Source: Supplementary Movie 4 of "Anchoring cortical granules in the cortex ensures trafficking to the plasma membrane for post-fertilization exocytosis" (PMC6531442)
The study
Cortical granules are vesicles about 200 nm wide whose contents, including the enzyme ovastacin, are released after fertilization and stop more sperm from binding. The authors film them in live eggs and test the roles of MATER (a maternal protein located beneath the egg membrane), actin and myosin.

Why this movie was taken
It shows granules close to the plasma membrane in an egg from a MaterHet female (one null copy of Mater, so MATER is present), for comparison with MaterNull eggs. The zona pellucida was removed and the egg stimulated with SrCl2 to trigger exocytosis. Left: merge of ovastacin-mCherry (red, cortical granules) and the membrane dye CellMask (green). Right: the ovastacin-mCherry channel alone, in grayscale. Live instant TIRF-SIM, which sees only about the first 120 nm above the coverslip and does not show the direction of movement in depth. One frame per second, 50 frames, clock 0 to 49 s. Scale bar 2 µm.

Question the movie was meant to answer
How do individual cortical granules behave at the plasma membrane over time, in position, brightness and length of stay, in a stimulated egg that has MATER?

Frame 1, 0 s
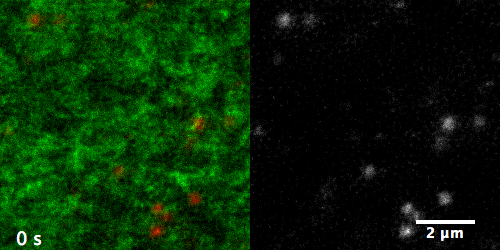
The cortex of a mouse egg holds cortical granules, secretory vesicles about 200 nm wide, just beneath the plasma membrane. At fertilization, calcium rises drive them to fuse with the membrane. The released ovastacin cleaves ZP2 in the zona pellucida, so further sperm cannot bind. Sr2+ imitates this trigger by evoking calcium oscillations without sperm. To fuse, a granule must first cross the cortical actin, reach the membrane and stay long enough to dock. MATER, present in this egg, lies in the same subcortical layer, and the experiment asks whether granules hold their place there, wander, leave or fuse.

At the start, roughly ten granules, marked by ovastacin-mCherry, lie within about 120 nm of the coverslip, sparsely scattered over some 8 µm of cortex, with one tight group of three. They are distinct spots, so their cargo still appears packaged. Their brightness varies: the dim ones probably sit deeper in the evanescent field or carry less ovastacin. The CellMask-labelled membrane is patchy, probably because microvilli and folds touch the glass unevenly, which could also affect how brightly a granule appears. One frame cannot separate docked granules from passing ones, or show whether the calcium response has begun.

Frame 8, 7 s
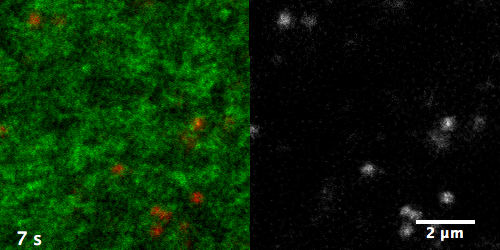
Most granules are held in place at the cortex: over 7 s the bright ones, including the lone granule and the loose pair far from the group of three, stay within about 0.1 µm of where they began and remain compact. Free 200 nm vesicles in fluid cytoplasm would probably wander further, so these are likely tethered to the cortex or membrane, or caged by actin. Persistence alone does not prove docking.

A few are less settled. One granule at the edge of the field slides outward by about 0.2 µm while the others do not follow, so its motion is its own. A dim ovastacin spot appears beside the group of three at 6 s and persists at 7 s, probably a granule entering the evanescent field.

The dim granule next to a bright neighbour strengthens at 5 s, then broadens at 6–7 s. This could be a second granule arriving alongside, or ovastacin starting to spread after fusion. Without a clear flash and loss of signal, exocytosis is unproven.

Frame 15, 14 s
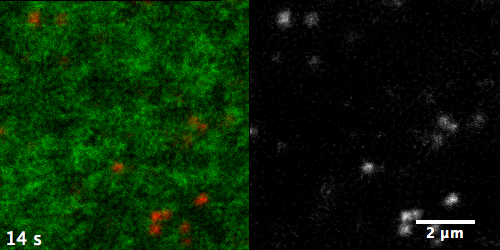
Most granules are still held near the membrane but shift within small territories, as expected of vesicles on a flexible tether or in a remodelling actin mesh. The granule above the trio slides about 0.2 µm, mostly after 12 s. Two members of the trio close from about 0.65 to 0.45 µm apart while the third keeps its distance from one of them.

Others are reaching this layer. The spot beside the trio stays and strengthens, and a dimmer one just beyond it is distinct by 8 s. Near the distant pair a dim granule flickers: present at 10 s, lost at 11 s, back from 12 s. A faint spot beside the bright granule with the broad neighbour sharpens at 13 s; by 14 s a spot touches that granule. If it is one vesicle, it jumped about 0.4 µm in 1 s, too far for a firmly docked one.

The bright granule dims by about a third at 14 s, while the lone granule and a trio member have gained signal, so neither bleaching nor a general change in illumination explains it. The diffuse ovastacin beside its neighbour fades by 10 s and returns at 14 s, which fits a deeper granule bobbing better than cargo spreading after fusion, though partial release is possible.

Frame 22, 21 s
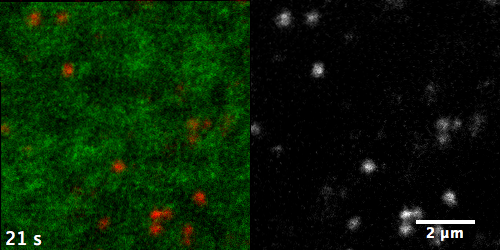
The stimulated egg is still delivering granules to the membrane. The dim granule below the distant pair, flickering since about 10 s, brightens strongly between 14 and 15 s while shifting about 0.25 µm, then goes on brightening and drifts only slightly through 21 s. It probably moved closer to the membrane and became tethered, perhaps after slipping through a gap in the cortical actin. A fusion flash would be expected to spread and fade within seconds, and this signal stays compact.

Held granules can also move in depth. The lone granule is about twice as bright at 21 s as at 0 s, although it has moved sideways by less than 0.2 µm, and the dimmer member of the pair has also gained. Its bright partner has not, so these two were probably drawn closer to the membrane. The pair meanwhile widens to about 1.0 µm at 16 s before narrowing again.

Another granule, nearly 2 µm to the side of the trio, does not settle: ovastacin is faint at 15 s, undetectable at 16 s, back by 17 s and fluctuating afterwards, as if the vesicle dips in and out of the evanescent field.

The bright granule and its neighbours now resolve into three spots, further favouring separate vesicles over released ovastacin. No granule clearly fuses.

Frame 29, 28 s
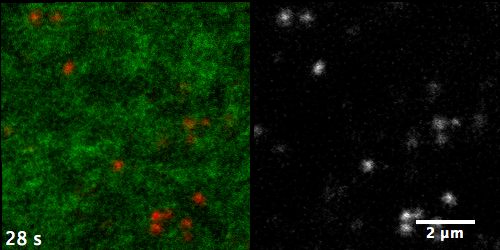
Granules near the membrane are not all equally secured. The one nearly 2 µm to the side of the trio is bright at 21 s, faint at 22 s, undetectable at 23 s, back by 24 s and fairly strong at 26 s, then almost gone at 28 s. Because ovastacin returns close to the same place, this is better explained by a granule bobbing in depth on a loose tether or moving actin mesh than by fusion, which would not restore the cargo, although a second granule arriving there is possible.

A similar visitor probes the membrane beside the three-spot cluster. A faint spot is present at 24–25 s and lost at 26 s; at 27 s a spot appears about 0.4 µm away and is still there at 28 s. Either one vesicle dipped, moved sideways and rose again, or two vesicles came up in turn.

Held granules still creep: one member of the distant pair moves gradually about 0.2 µm toward its partner, suggesting local cortical remodelling. The trio, the lone granule and the late arrival below the pair stay bright and compact, so they show no sign of releasing cargo.

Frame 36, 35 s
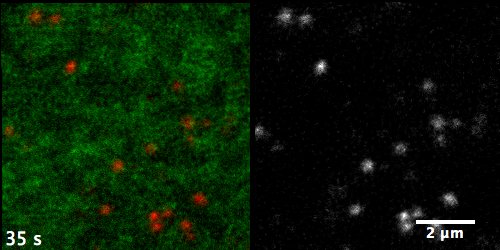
Granules keep exchanging between the membrane layer and the cytoplasm just beneath it, with more gains than losses here. The visitor beside the three-spot cluster does not settle: its ovastacin strengthens to a compact spot at 30 s, is almost gone at 31 s, flickers faintly at 32 s and is undetectable at 33 s. A brighter compact spot then appears at 34 s about 0.4 µm away and is still there at 35 s. It could be the same vesicle sinking, moving sideways and rising, or a second one. The loss took only about 1 s, so at one frame per second fusion cannot be excluded, but no flash or spreading signal marks it.

Another granule appears within 1 s, at 35 s, about 0.4 µm from where the bobbing granule beside the trio was last clear, so it too may be a return. The dim granule above the three-spot cluster sharpens by 33 s while shifting about 0.25 µm, then holds, probably by moving closer to the membrane and being caught there.

The cluster's members flicker without a clear trend. The trio, distant pair and lone granule remain held, suggesting that firmly and loosely retained granules coexist.

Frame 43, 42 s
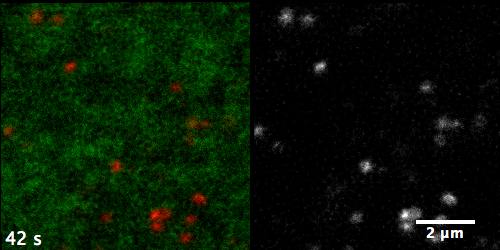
Arrival near the membrane does not commit a granule to staying there. The granule that surfaced at 34 s beside the three-spot cluster weakens step by step from 35 to 38 s, when it is only faint, but at 39 s ovastacin is back at nearly full strength within about 0.2 µm of the same place, and at 40 s it is gone. Repeated weakening and recovery fits a vesicle bobbing on a loose tether. The final one-frame brightening followed by loss could instead be a brief fusion, but the signal was compact, no brighter than at 34 s and left no spreading halo, so sinking seems likelier.

The 35 s arrival beside the trio behaves similarly: it dims at 36 s, recovers at 37 s, weakens again and partly returns by 42 s after drifting about 0.25 µm.

Neighbouring granules also move independently. The two just beyond the trio separate from about 0.45 to 0.65 µm as the nearer one dims and its partner brightens, so they are not rigidly linked, and local actin remodelling could part them. The trio, the distant pair and the granule below the pair remain held, so retention still outlasts most visits, and no fusion is clear.

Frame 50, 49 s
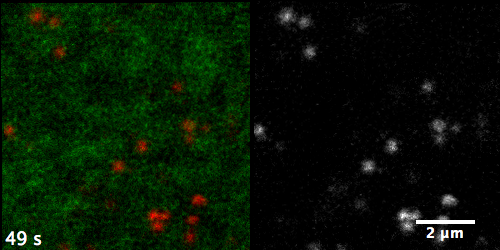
A granule secured near the membrane for nearly 30 s breaks from its position. The one below the distant pair dims by about a quarter between 41 and 42 s while moving about 0.1 µm toward the pair; at 43 s it is replaced by a faint spot nearly 0.6 µm away, which brightens to 45 s and then stays within about 0.2 µm, at roughly half the former brightness. This is close to where ovastacin flickered at 10 s, before the granule settled. Long residence therefore did not mean permanent docking. It probably slipped its tether, dipped, moved sideways and was recaptured. Rapid fusion plus a new arrival is possible, since one frame per second could miss a flash.

Between the lone granule and the three-spot cluster, ovastacin returns within about 0.2 µm of where the 34–39 s visitor was lost: faint and diffuse from 43 s, almost gone at 45 s, bright and compact from 46 s to the end. It may be the same vesicle, finally caught, or another using the same site. The bobbing granule beside the trio strengthens at 44 s but is barely detectable by 47 s.

The trio, distant pair and lone granule stay held to the end. Over 49 s, this MATER-containing cortex combines long retention with exchange and occasional hops. No granule clearly fuses, and without the MaterNull egg these frames cannot assign retention to MATER.

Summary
Cortical granules must cross the cortical actin and remain at the membrane before calcium-triggered fusion can release ovastacin. In this Sr2+-stimulated egg, two behaviours coexist. The trio, distant pair and lone granule remain present and compact from 0 to 49 s, moving only within small territories, as expected of tethered or caged vesicles. Other granules exchange with deeper cytoplasm. One brightens below the pair at 14–15 s and stays almost fixed until 42 s; at 43 s it is replaced by a spot nearly 0.6 µm away, probably after slipping its tether and being recaptured. Another beside the trio bobs in and out from 15 s onward. Near the three-spot cluster, ovastacin visits at 24–25, 27–30 and 34–39 s, and from 46 s stays to the end. Distinct spots rise from about 11 at 0 s to about 17 by 21–26 s, then level off. No fusion is clear, and whether calcium had risen is not shown. In other mouse eggs, secretion became visible 10–20 min after SrCl2 was added (PMC6310882), so a 49 s window could fall before or between fusions.

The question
The movie answers it partly. In position, most granules shift by 0.2 µm or less over several seconds, with occasional apparent hops of 0.4–0.6 µm (13–14 s, 42–43 s). In brightness, the trio and pair stay readily visible and the lone granule doubles by 21 s while hardly moving sideways, whereas loosely held granules rise and fade within 1–4 s (21–28 s, 30–31 s, 34–40 s). Stays range from a few seconds to at least 49 s, so the longest are cut off by the movie's end. Brightness mixes depth with cargo, and granules are not individually identifiable after disappearing. One frame per second could miss fusion, which elsewhere appears in TIRF as a flash followed by spreading (PMC9988257). These frames alone cannot assign retention to MATER. In the companion MaterNull movie, far fewer granules are visible at once (usually none to four), and several appear brightly for one frame only. That fits a role for MATER in retention, but it is one egg each and the MaterNull membrane touches the glass more unevenly.

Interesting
1. Granules accumulate near the membrane, mostly in the first 21–26 s, while the lone granule and one pair member brighten but another pair member does not. Stimulation may open cortical actin faster than fusion removes granules. I am fairly confident of the gain but not its cause. CellMask signal halves evenly with its pattern largely kept, as dye bleaching would produce; this gives no sign of the egg settling onto the glass but could mask it. Calcium imaging, unstimulated eggs and a stable depth reference would help.

2. Ovastacin disappears and returns near the same spots, beside the trio (15–47 s) and near the three-spot cluster (34–49 s). A flexible tether, or a fixed capture site used by successive granules, could explain this. I have moderate confidence in bobbing. Photoconverting single granules would test identity, and dual-depth imaging with actin or myosin inhibition would test the mechanism.

3. Neighbours move relative to each other. Two trio members close from about 0.75 to 0.45 µm by 14 s and stay close; the pair widens from about 0.85 to 1.0 µm at 16 s, then narrows to about 0.65 µm; the two granules beyond the trio separate (35–42 s). Some may share a cortical patch or link. Confidence is low with so few clusters. Correlated-motion analysis of many granules, with labelled actin and MATER, could test this.

